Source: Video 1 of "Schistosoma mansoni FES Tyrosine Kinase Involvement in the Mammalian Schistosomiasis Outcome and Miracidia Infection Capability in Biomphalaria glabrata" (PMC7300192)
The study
The authors use double-stranded RNA to knock down Smfes in this parasitic flatworm at several life stages, and test development, infection of mice, and the behaviour of miracidia, the free-swimming larvae that infect the snail Biomphalaria glabrata.

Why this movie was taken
It is the untreated control, with miracidia hatched from eggs that received no dsRNA. Companion movies show GFP-dsRNA (unspecific control) and SmFES-dsRNA groups. Miracidia in 1 mL of chlorine-free water in a well of a 6-well plate were filmed through a stereomicroscope (10x, 30 frames per second) for 1 min; 70 µL of B. glabrata mucus was then added and they were filmed for another minute. There is no fluorescent marker. Single view; no clock or scale bar is visible in the first and last frames. The moment and position of mucus addition in this file are not stated, and its playback timing is uncertain.

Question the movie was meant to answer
How do untreated miracidia swim before and after snail mucus is added, and does their path, speed or distribution differ between the two periods?

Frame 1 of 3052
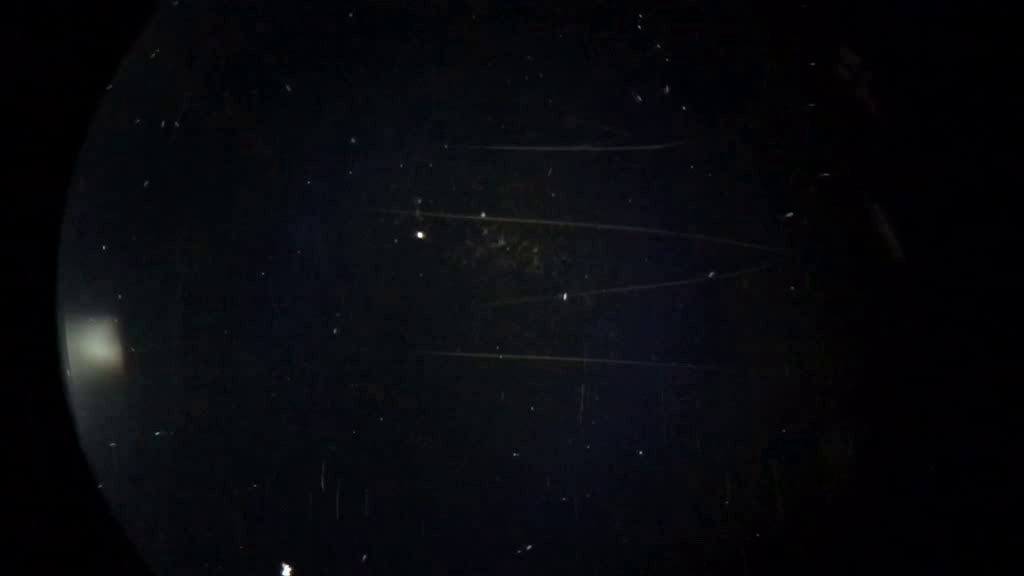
The animals under study are miracidia, the free-swimming larvae of *Schistosoma mansoni*, roughly 0.15 mm long. Cilia on their epidermal plates beat in coordination to drive them forward, while body-wall muscles and a small nervous system bend the body and steer it. Miracidia do not feed; they burn stored glycogen, so they have only hours to reach a snail. In other work they swim at around 2 mm/s in fairly straight runs, guided by light and gravity, and respond to glycoconjugates and peptides shed by *Biomphalaria* by slowing, turning more often and doubling back, which keeps them near the source. The mucus tests that switch from searching to host response. Because these larvae received no dsRNA, they set the normal behaviour against which Smfes knockdown will be judged.

Here the larvae are presumably in plain water, still searching, although the moment of mucus addition is unknown. Small light-scattering bodies are spread through the well with no obvious crowding at one site, consistent with dispersed swimmers. Some are slightly elongated, as a larva would be, but one frame cannot separate miracidia from egg remnants or debris, nor show speed or direction. Sustained, self-directed movement in later frames will identify the living larvae.

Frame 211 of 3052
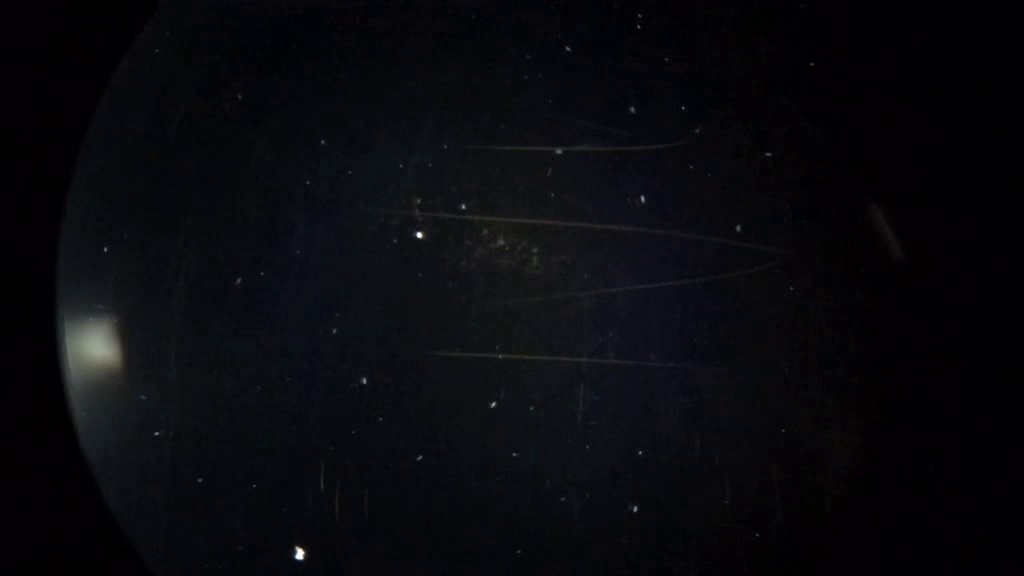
The living miracidia are now cruising actively, with ciliary beating carrying them across the well rather than holding them in one place. Several larvae pass through the central water together, continue out of it, and leave it almost free of swimmers before others enter by the end of the interval. One large bright body, probably debris or an egg clump, creeps only slightly, so slow drift of the water cannot easily explain the larvae's much larger displacements.

Many small specks never move, so my earlier reading of dispersed swimmers was too generous: much of that spread is probably debris, eggshells or inactive larvae.

The central group does not persist, so it looks like crossing paths rather than attraction. Larvae followed through the interval run nearly straight and at an even pace, typically gaining about a fifth of the view's width in 60 frames, and sharp turns are rare. This fits host searching in plain water, with no sign yet of the gathering or doubling back that snail mucus would be expected to evoke.

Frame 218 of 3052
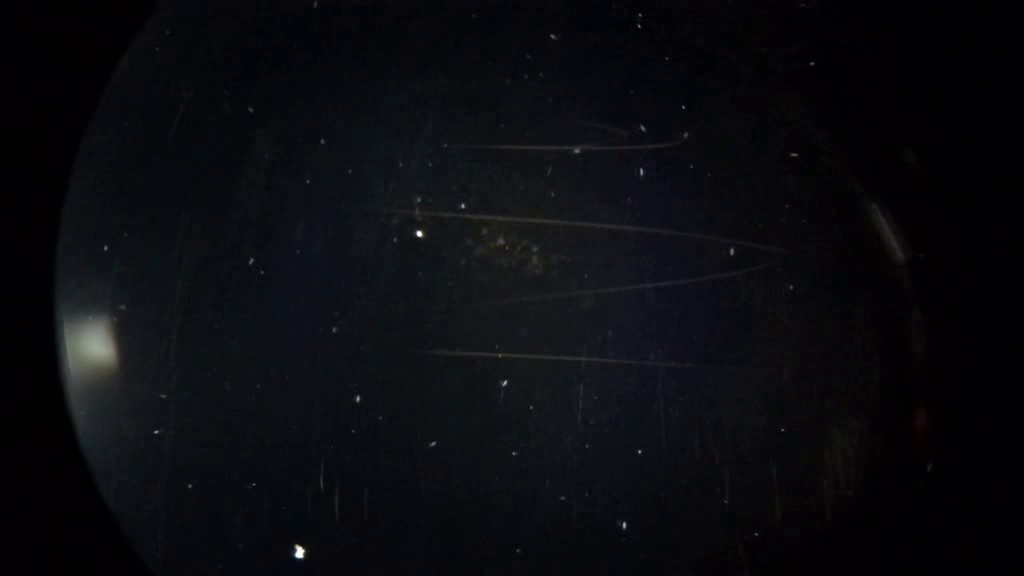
The miracidia are swimming under their own power, each on its own heading, with ciliary beating moving them forward. Several can now be followed individually, unlike in the earlier interval: each advances about two to three body lengths, generally along its own long axis. Upper right of centre, two neighbours head almost straight toward each other, while others go sideways or obliquely. No current could carry neighbours in opposite directions, so this is self-propulsion. Meanwhile the bright clump and many small specks stay put, as debris, eggshells or inactive larvae would.

Over this short stretch the paths look straight, with no visible reversal and no shared heading toward one site. That fits dispersed searching, when steering by the body-wall muscles is probably slight, and gives no sign of a mucus response, though the interval is too brief to judge turning rate. All swimmers advance and then pause together, probably from repeated video frames, so absolute speed remains unreliable.

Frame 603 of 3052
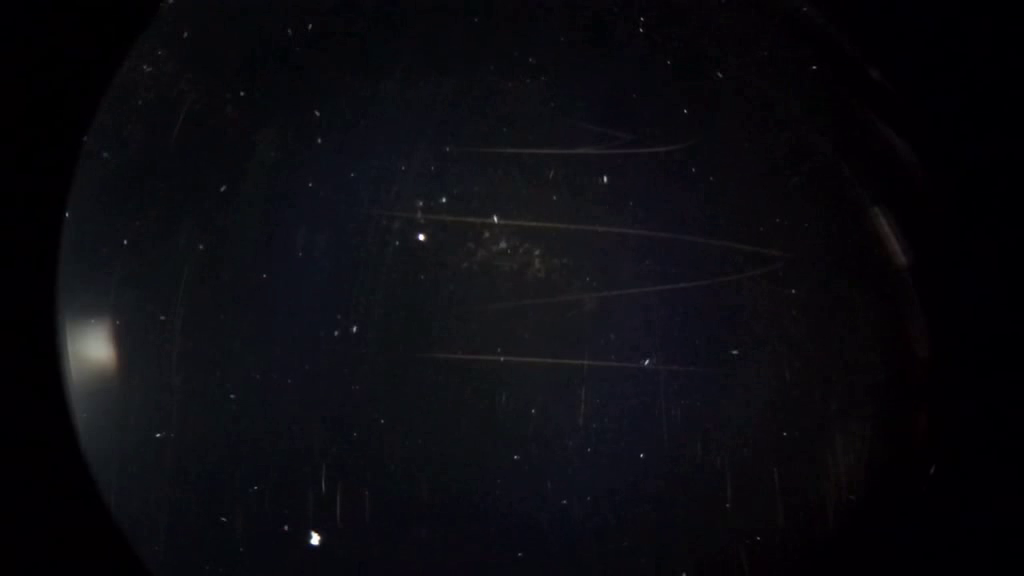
The miracidia keep ranging across the well, their ciliary drive sustained with no sign of fatigue or settling. Toward the right side, one or two larvae give way to a loose handful midway through the interval, and then the area thins again to about two, while three small specks there never leave their places. Such filling and emptying is what independent swimmers produce when their paths happen to overlap; larvae held by an attractant should accumulate instead.

The bright clump creeps a little further, even relative to the fixed specks, so it is probably loose and carried by weak flow, perhaps stirred by the larvae themselves. The specks are more likely stuck to the dish or lying on its floor.

Larvae that can be followed keep the same pace as before and long, nearly straight courses, with only a few per cent of their steps turning sharply. With no lasting cluster either, this still looks like search behaviour, probably before mucus.

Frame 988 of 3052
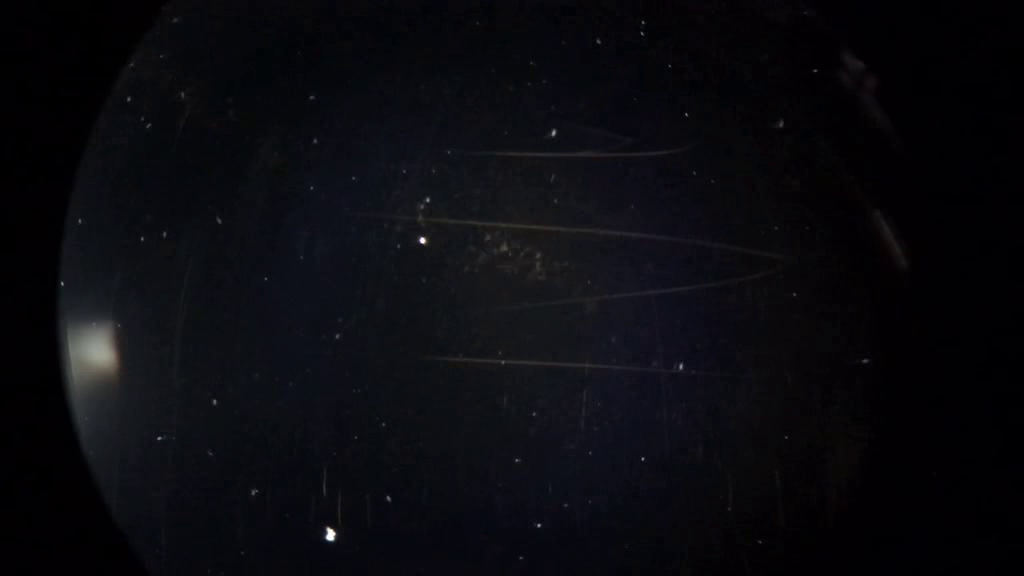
The miracidia are still in sustained search swimming, with cilia carrying them through the well and no general slowing or holding at one site. In the central and lower water, larvae come close to one another at several moments and in different places. By the end only one or two apparent swimmers remain there, among specks that have kept their positions. These close passes are probably chance crossings: miracidia do not mate, since schistosome pairing happens only between worms in the mammalian host, and larvae responding to snail cues would be expected to keep circling back to the same water.

Most larvae followed here run long, nearly straight courses at an unchanged pace. A few, mainly toward one edge of the well, loop tightly for up to about 70 frames before moving on, so occasional turning in place belongs to the plain-water baseline too, perhaps after contact with the wall or floor.

The bright clump creeps about its own width in one steady direction, much less than the swimmers' displacements, so weak flow probably still moves it. No sudden stirring marks a mucus addition, and the behaviour still fits plain water.

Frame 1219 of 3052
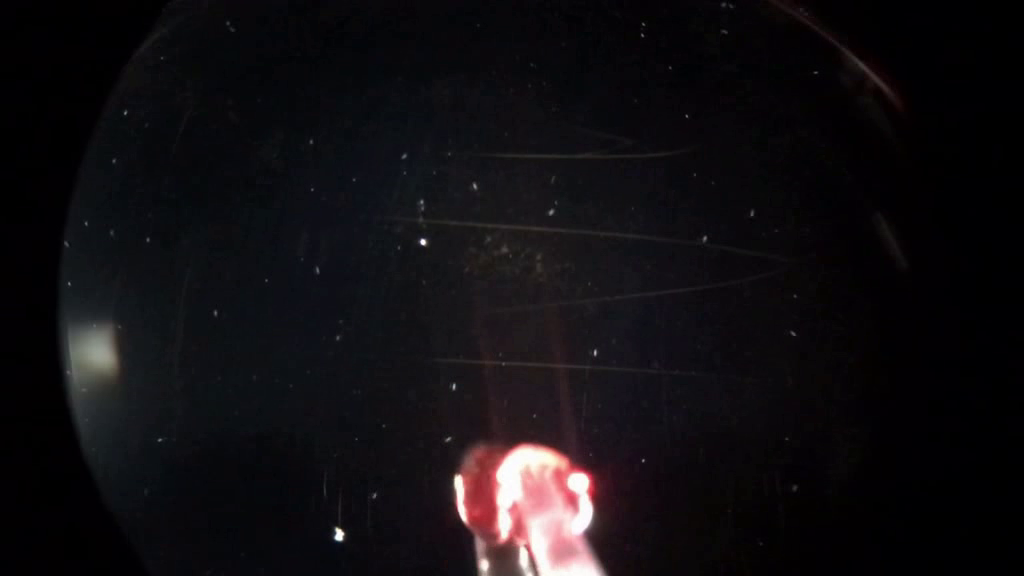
The miracidia keep searching in dispersed fashion right up to the end of the interval, when a large, strongly lit object enters the lower centre of the well. It is probably the pipette tip or fingers delivering the snail mucus, though no release of liquid can be seen. If so, these are the last moments of the plain-water baseline: larvae have been passing singly or in small groups through the central and lower water, with none held there.

With the object present, the swimmers are still scattered and show no crowding toward it. Any dissolved cue would first have to reach them by mixing or diffusion, then act through sensory endings, mostly at the larva's front end, so a lack of response now says little. The visible fixed specks keep their places and the loose clump merely continues its slow creep, so the water has not yet been strongly stirred. Later gathering must be separated from that stirring, and from any reaction to the object's shadow or reflected light.

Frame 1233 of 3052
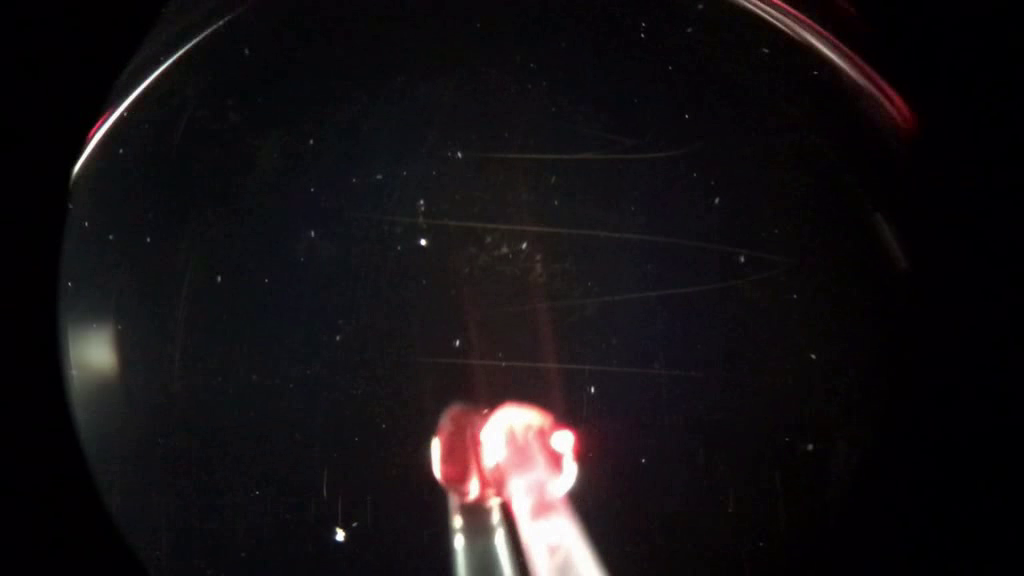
The miracidia hold their search swimming while the probable pipette tip pushes slightly deeper into the well. Several can be followed individually, and their courses are nearly straight. Near the object, one larva swims away from it, another toward it, and a third obliquely up to its edge, where glare makes it hard to see. Farther off, two neighbours pass each other in opposite directions. Each keeps advancing without a clear stop or reversal, so ciliary drive continues and the body-wall muscles are probably making only small steering corrections.

These opposed headings argue against a shared attraction, or an avoidance reaction to the object's light or shadow. The clump and fixed specks barely move, so no strong jet has reached them. The well's rim brightens late, which could be reflected light or a disturbed meniscus, but is not proof that mucus has been released. Even if it has, this brief interval probably leaves too little time for the cue to spread and alter turning.

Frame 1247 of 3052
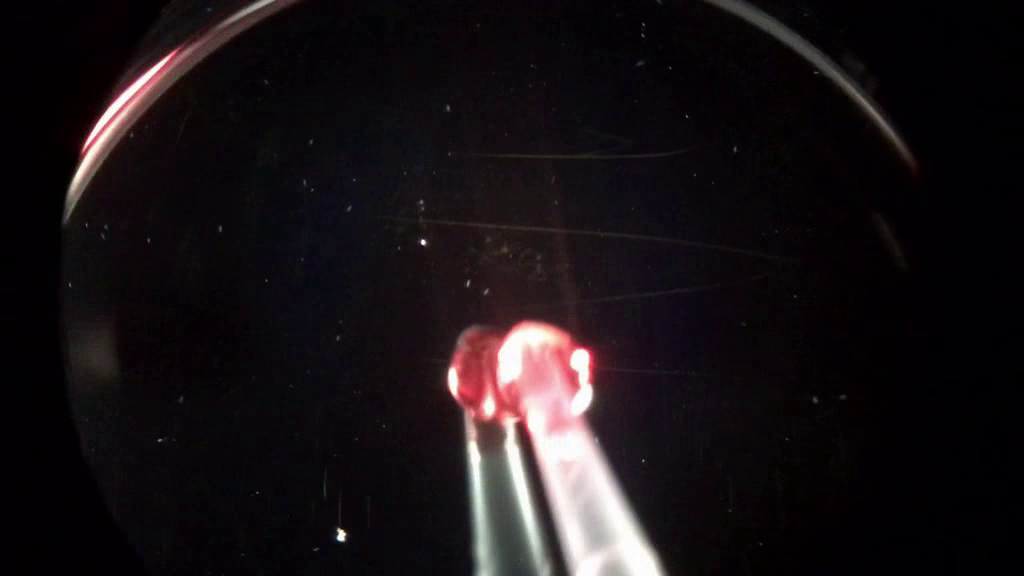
The miracidia keep up straight search swimming even beside the probable pipette tip, so neither the tip nor anything it may be releasing has yet changed their behaviour. Just ahead of it, one larva swims steadily away while another comes toward it, and the two pass close together without stopping, turning or joining. A third continues alongside until the object hides it, and another farther off advances on its own straight course. These larvae cover similar distances at each visible advance, which suggests that ciliary drive stays constant and the body-wall muscles make only small corrections.

The tip pushes farther in and then backs off slightly, its rounded end unchanged in size, so no drop visibly detaches. The clump and fixed specks hold still, ruling out a strong jet near them, though not a gentle release of mucus. Glare and a darker exposure hide faint bodies, so fewer visible specks need not mean fewer swimmers. The real test comes once a cue has had time to spread.

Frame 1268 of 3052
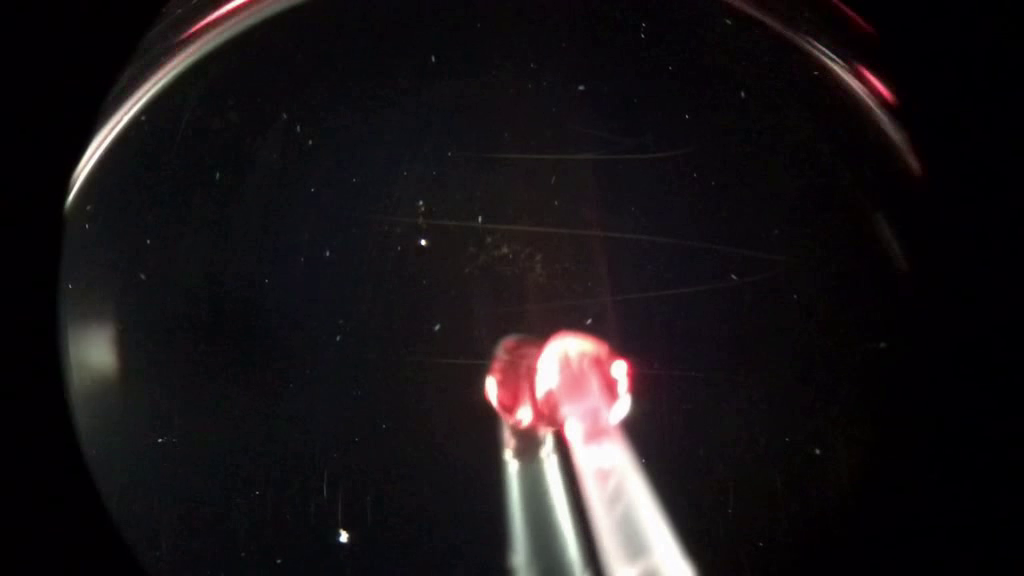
The miracidia are still searching in straight runs, and the two that passed close together ahead of the probable pipette tip now simply part company. One swims steadily away from the tip; the other crosses the water ahead of it and carries on obliquely past its side. Each covers nearly equal distances at successive views with no stop, loop or reversal, so ciliary drive looks constant and the body-wall muscles add little steering. A close encounter with another larva, and with a bright moving object, evokes no visible turning.

The tip draws back and shifts sideways, keeping its swollen end. That end is probably a hanging drop of mucus, and its darker twin probably a reflection in the water or dish; if so, the mucus is not yet in the well and these larvae still show baseline swimming, although an unseen leak cannot be excluded. The fixed specks stay put and the clump barely shifts, consistent with undisturbed water.

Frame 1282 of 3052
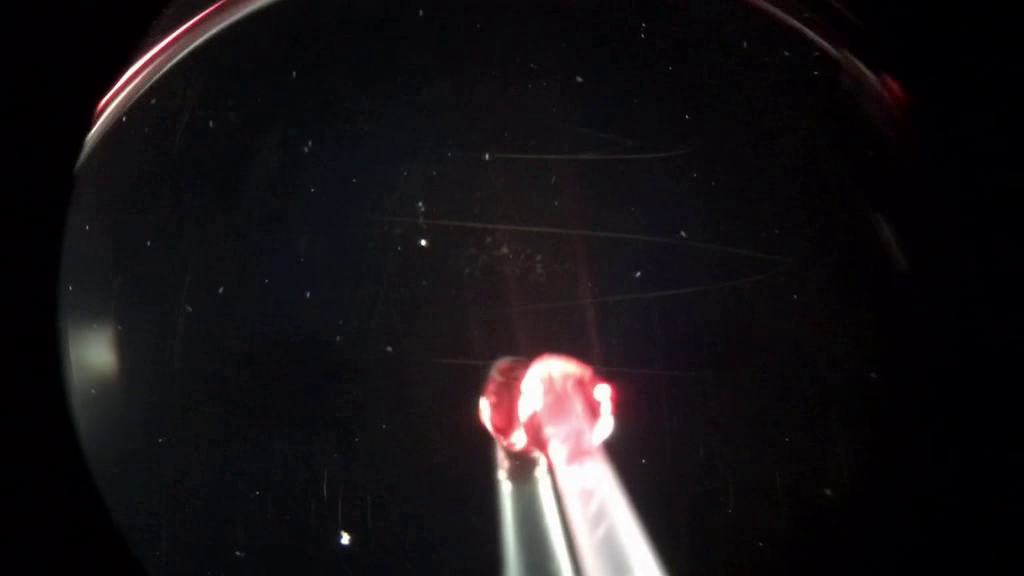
The miracidia are still searching, but one now shows active steering. The larva that passed obliquely by the side of the probable pipette tip bends its course smoothly by some tens of degrees and ends up heading away from it, while covering similar distances at each visible step. Its cilia therefore seem to keep driving steadily while the body-wall muscles probably hold a slight bend, so a course correction rather than a stop or a doubling back.

Its neighbours do not share the turn. The larva leaving the tip keeps a straight heading, another farther ahead also swims directly away, and a third cuts obliquely across the water between them. One gentle curve among straight, differently aimed runs looks spontaneous, although a reaction to light or a trace of leaked mucus cannot be excluded.

The tip draws back a little further with its rounded end intact, and the fixed specks stay put while the clump scarcely shifts. With no visible release or stirring, this is probably still baseline.

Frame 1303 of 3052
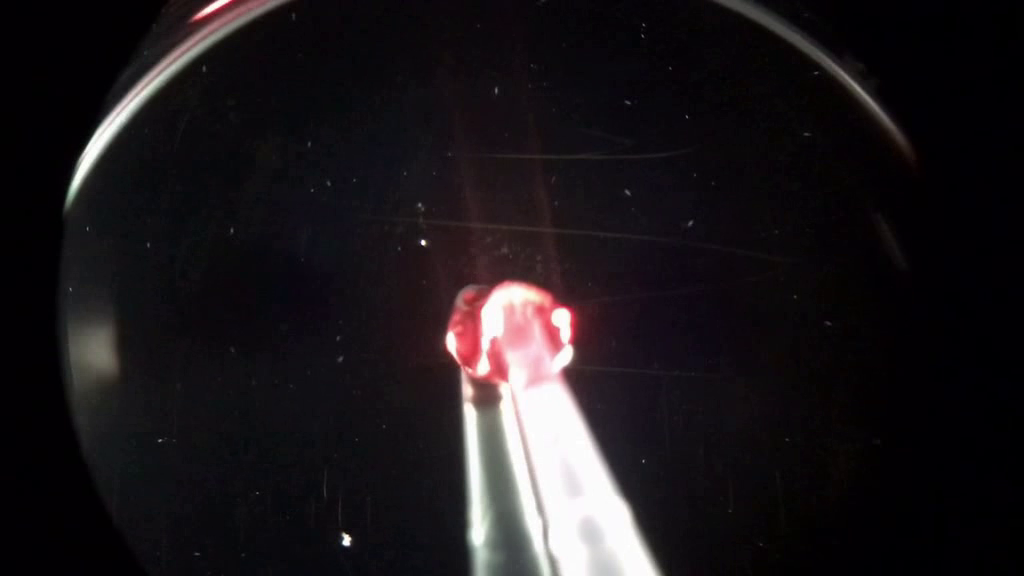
The miracidia keep searching in evenly paced, mostly straight runs even as the probable pipette tip pushes forward again. The larva that curved earlier now swings smoothly back by a similar amount, so it weaves rather than circles, and it covers nearly the same distance at each view; body-wall bending probably shifts from one side to the other while the cilia keep driving. Near the tip, two others swim off obliquely on divergent headings, one passing close to where the other had been, and a third leaves straight ahead. All three cover almost equal distances at each view, and their speeds are alike, so the cilia probably beat at a steady rate.

Although these three move away from the tip, each was already on that heading and none speeds up or turns as the tip advances, while another farther off crosses sideways. That argues against an escape from light or shadow, and there is no doubling back toward a host cue.

The tip's rounded end stays intact, and the fixed specks hold still with the clump barely shifting, so the mucus is probably still undelivered, though slight leakage could go unseen.

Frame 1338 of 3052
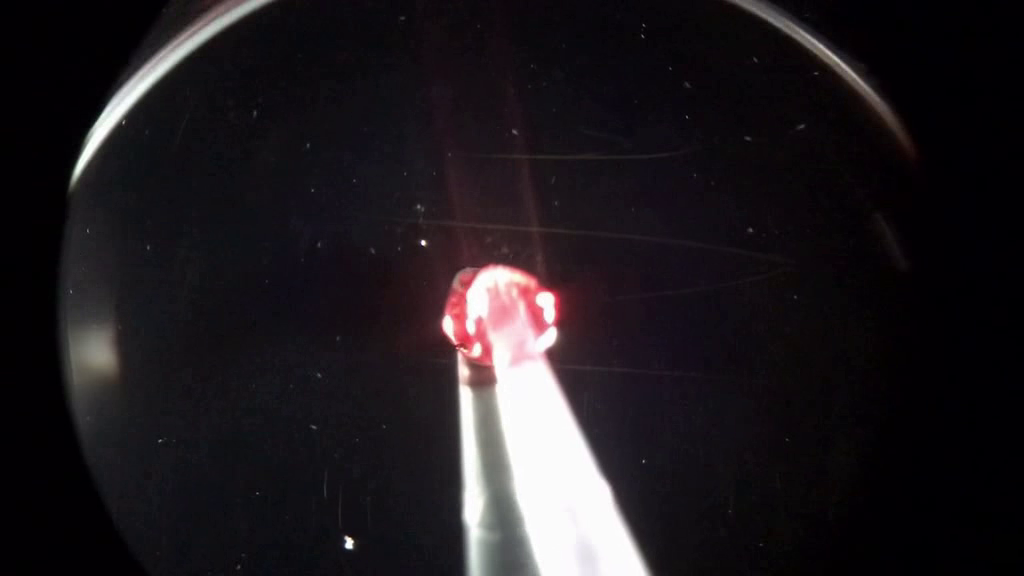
The miracidia are still dispersed and searching, so the snail cue probably has not reached them yet. Larvae that can be followed, ahead of the probable pipette tip and to its sides, keep the pace they had before it came in; some courses curve gently but almost none turn sharply. Ciliary drive and steering therefore look unchanged, while the fixed specks hold their places. None collects around the tip, and no patch of water fills and stays full, as host-cue turning would be expected to produce.

The swollen end of the tip stays attached and looks slightly smaller, and it now overlaps its presumed reflection more closely. That suggests the mucus drop is being lowered toward the water surface, although a small loss of liquid could also shrink it. The clump barely shifts, and nothing shows the drop merging with the water, so this still reads as baseline, probably shortly before delivery.

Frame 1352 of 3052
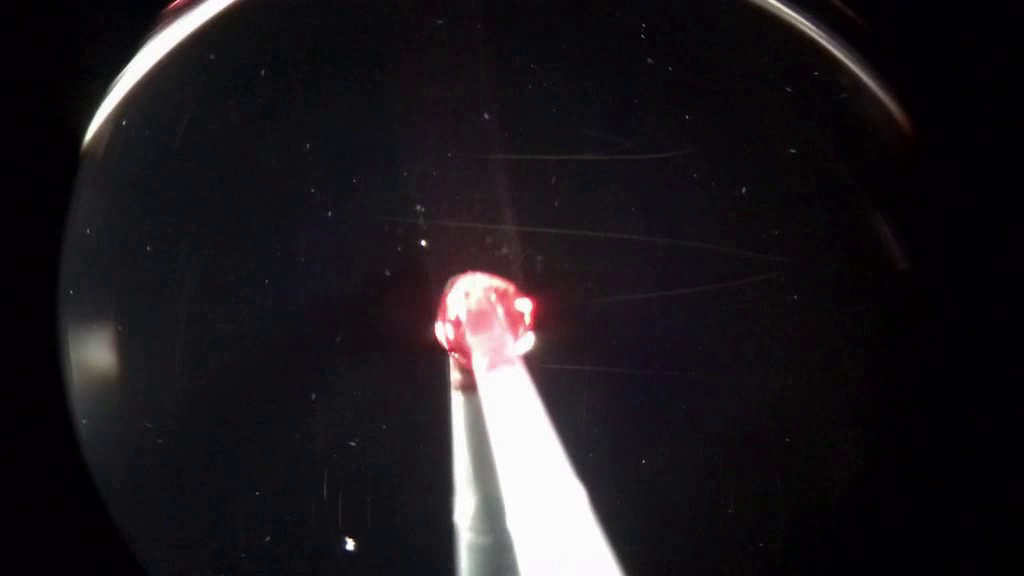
The miracidia keep up straight, evenly paced search swimming, so their behaviour still looks like baseline even as the presumed mucus drop comes very close to the water. One larva ahead of the probable tip swims obliquely away, and another farther to the side also advances away. A faint third, beside the drop, moves obliquely toward the water next to it. None visibly stops, loops or reverses, which fits steady ciliary beating with little steering by the body-wall muscles. Their different headings, including one inward course already under way at the start, do not suggest a shared pull or an escape from the tip.

The drop and its presumed reflection now almost coincide, strengthening the earlier reading that it is being lowered to the surface. It stays rounded and attached, the fixed specks hold still and the clump barely shifts, so contact or release is not shown. Even if mucus has just touched the water, little cue would probably have reached the larvae's sensory endings yet.

